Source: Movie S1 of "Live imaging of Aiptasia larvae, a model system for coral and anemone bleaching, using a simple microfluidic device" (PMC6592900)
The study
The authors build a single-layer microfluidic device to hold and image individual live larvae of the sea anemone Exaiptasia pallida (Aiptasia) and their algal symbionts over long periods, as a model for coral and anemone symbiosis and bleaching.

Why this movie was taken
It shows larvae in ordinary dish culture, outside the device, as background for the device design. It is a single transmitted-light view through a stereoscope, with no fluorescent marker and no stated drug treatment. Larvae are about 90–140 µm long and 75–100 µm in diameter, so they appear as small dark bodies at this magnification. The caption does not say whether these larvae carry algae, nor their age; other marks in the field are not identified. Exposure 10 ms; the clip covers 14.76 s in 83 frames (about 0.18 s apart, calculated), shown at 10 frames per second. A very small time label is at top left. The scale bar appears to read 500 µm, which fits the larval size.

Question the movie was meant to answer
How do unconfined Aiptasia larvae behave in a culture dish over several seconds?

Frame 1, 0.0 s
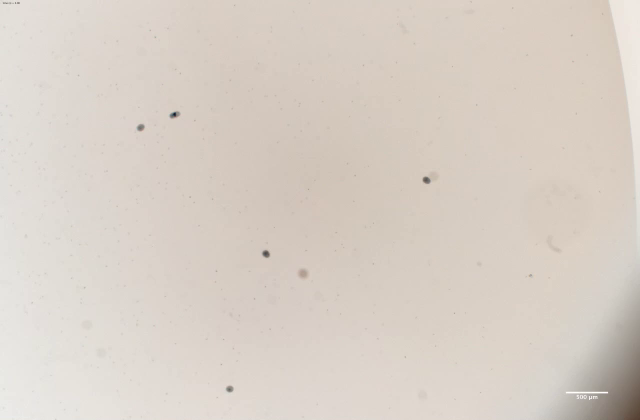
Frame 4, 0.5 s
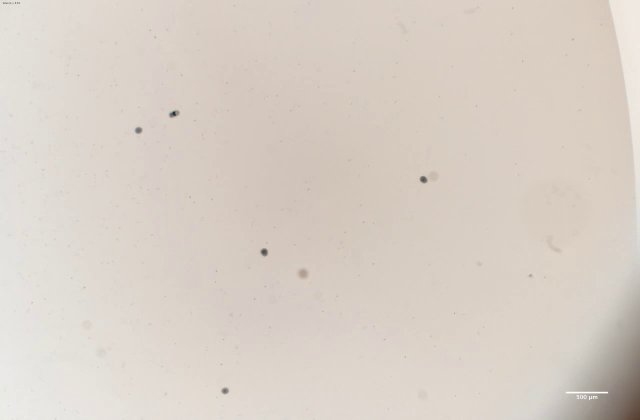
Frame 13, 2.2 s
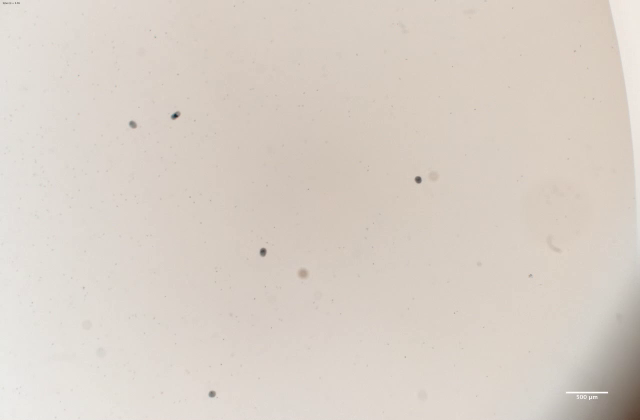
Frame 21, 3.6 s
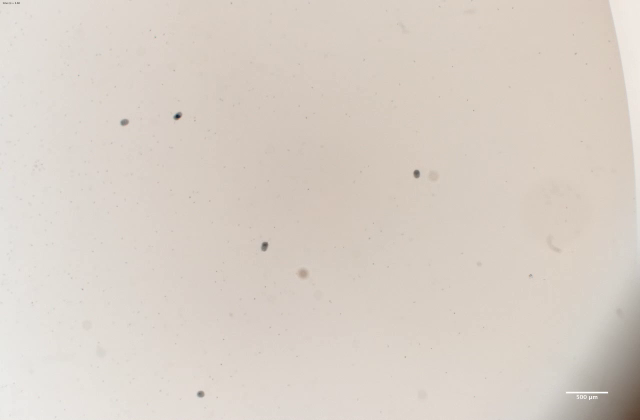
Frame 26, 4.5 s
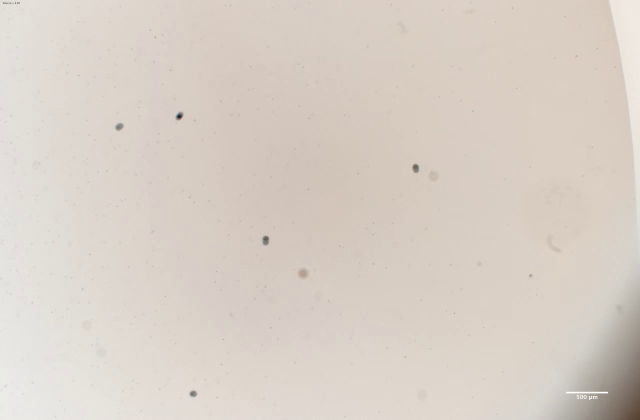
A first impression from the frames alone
Two well-separated larvae swim almost parallel, near-synchronous paths and keep a nearly constant separation. Seen: both larvae head sideways, slow at about 1-2 s, swing right, run end-first, turn left from about 4-8 s, swing right again near 9.5-10.8 s, then repeat the left turn. My approximate contact-sheet readings give net displacements near 1.0 and 1.1 mm in nearly the same direction (about 53° from the horizontal). The vector between them changes by only about 0.1 mm, so this goes beyond sharing a period. Fixed marks do not move, which excludes stage motion, and specks in the same water show no common drift. Established: flow fields of small ciliated swimmers decay with distance, so direct coupling across about 20 body lengths should be very weak. Inference: a shared cue (light direction, gravity, or orientation reset when the dish was handled) acting on two similar bodies, or chance. Only two larvae and fewer than two cycles are available.

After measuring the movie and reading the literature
Two anemone larvae swim side by side, briefly
For 15 seconds one pair of sea anemone larvae, 2 mm apart, weaves along similar paths nearly in step, but with one pair and fewer than two cycles this is best read as two similar swimmers and a chance match.

The decisive tests cannot be run on these files: no longer free-swimming record, no light or handling step, and no depth information. What can be said concerns one pair of larvae, 1 of 6 pairs among four travelling larvae, in one 15-second movie.

The first reader's description holds. Tracking in all 83 frames gives net moves of 0.99 and 1.09 mm in directions less than 1° apart. The pair stays 1.98-2.14 mm apart, and the vector between them changes by at most 163 µm. Both weave with a period near 7.5 s, their turning points within 0.7 s of each other, and speeds correlate at 0.92. They are not copies: headings differ by up to 65°, and at 9.5 s the central larva looks end-on while the other does not. The stage is still.

Ciliated larvae commonly swim in corkscrews. Seen from above, such a body weaves and appears to slow as it tips out of the image plane. The rounder outlines at slow moments fit this, but depth was not measured.

Synchrony is not established. With fewer than two cycles there is in effect one coincidence of phase. A 0.7 s shift hardly harms the match; half a cycle doubles the mismatch. The unshifted match does rank best among circular shifts, but so do weak speed correlations with a third larva, so that test is too lenient. Simulations under assumed spreads put a chance match at 0.8-5.5%. That counts against chance, although the pair was picked after viewing. The third larva weaves at about 2.8 s late on and the fourth barely weaves.

A shared heading may be real: the travelling larvae go up or left (p about 0.015 with or without the edge larva), but if each parallel pair counts once, p is 0.13. The left is brighter; the light direction is unknown.

Water flow is less firmly excluded than the first reader said. Specks near the central larva move up and then left, broadly as it does, at about half its vertical drift. Random areas match this in 5-7% of placements, and specks near the other larva show little common motion. A positive control recovered an imposed drift. Both bodies point along their changing paths, as active swimmers do.

The other movies opened show one trapped larva each. All six figures concern the device and trapped larvae. The nearest paper opened describes swimming modes of Nematostella larvae and calls helical swimming stereotyped across marine species. What remains is one brief in-step pair, most simply two similar swimmers that happened to match.

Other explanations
1. Shared directional cue (light, chemical, gravity) giving a common heading, possibly resetting phase: about 20%. For: five movers have net directions of 90-171°, Rayleigh p 0.014; without edge-hugging F, p 0.015. The left of the field is brighter (222 against 198-207). Against: if A-B and C-D each count once, with F, p is 0.13. The right centre is also slightly brighter than the middle. C and D share neither phase nor period. Light direction and handling are not stated.

2. Local water flow contributing to the likeness: about 12%. For: moving specks within 70 px of A go upward, mean -1.27 px per 0.54 s, about half A's vertical drift (n=62, resultant 0.48). In the first half they go up (0.35, -1.82; n=40), in the second left (-1.50, -0.27; n=22), broadly as A does. A positive control shows that a common drift is detectable: imposing (-1.8, -2.5) returned (-1.93, -2.41). Against: similarly sized discs elsewhere do as much in 5-7% of placements, so the bias near A is marginal; around B the resultant is 0.12 and over the field 0.05. In A and B the body axis turns with the heading, as in active swimming. E stays put, but may be attached. Specks are 1-2 px, compressed, and may be motile or at another depth. Flow near A is not excluded.

3. Hydrodynamic coupling over about 2 mm, near 18 body lengths: under 2%; expected to be very weak (established knowledge), not tested.

4. Stage motion, ghost image or tracking error: under 1%; fixed marks stay still and A and B differ in detail.

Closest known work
Nearest opened: PMC13499137 (passages). Nematostella planulae swim in straight, swirl, turn and pause modes, and helical swimming is called stereotyped across several marine species. Same: swimming of a sea anemone planula. Different: species; no in-step pair in the passages read. Left as new: only one Aiptasia pair in step for under two cycles, cause untested.
PMC8531007 (passages): ciliates such as Tetrahymena swim along helical paths, measured in 3D. Same inferred path type; single cell; no synchrony passage returned.
PMC4726165 (passages): Aiptasia larval development; the ciliated blastula rotates; no swimming paths in the passages read.
PMC10587101 (passages): negative phototaxis in Aiptasia polyps; cites light effects on cnidarian larval swimming. Relevant to a shared cue; not Aiptasia larvae.
PMC7054338 (abstract only): Acropora palmata larvae scored for spiral swimming; no phase comparison in the abstract.
PMC13245902 (abstract only): Acropora larvae contract and slow on dimming, a precedent for a shared light event; D shows no simultaneous slow-down.

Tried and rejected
Sinusoid-plus-drift fits to all frames are poor (A 3.25, B 2.38 px RMS) and better after dropping the first 1.8 s (1.65, 1.08 px; both 6.7 s), so no phase-locking statistic was taken from them. Early speck analyses were dominated by fixed specks and possibly larval edges; repeated with fixed specks and a 16 px zone around larvae removed, then checked with a positive control and random discs. B's aspect in the first three frames is contaminated by an adjacent fixed disc. F could be tracked only from about frame 30 onward. My earlier remark that the closer pair C-E does not move together was dropped as evidence, because E may be attached.

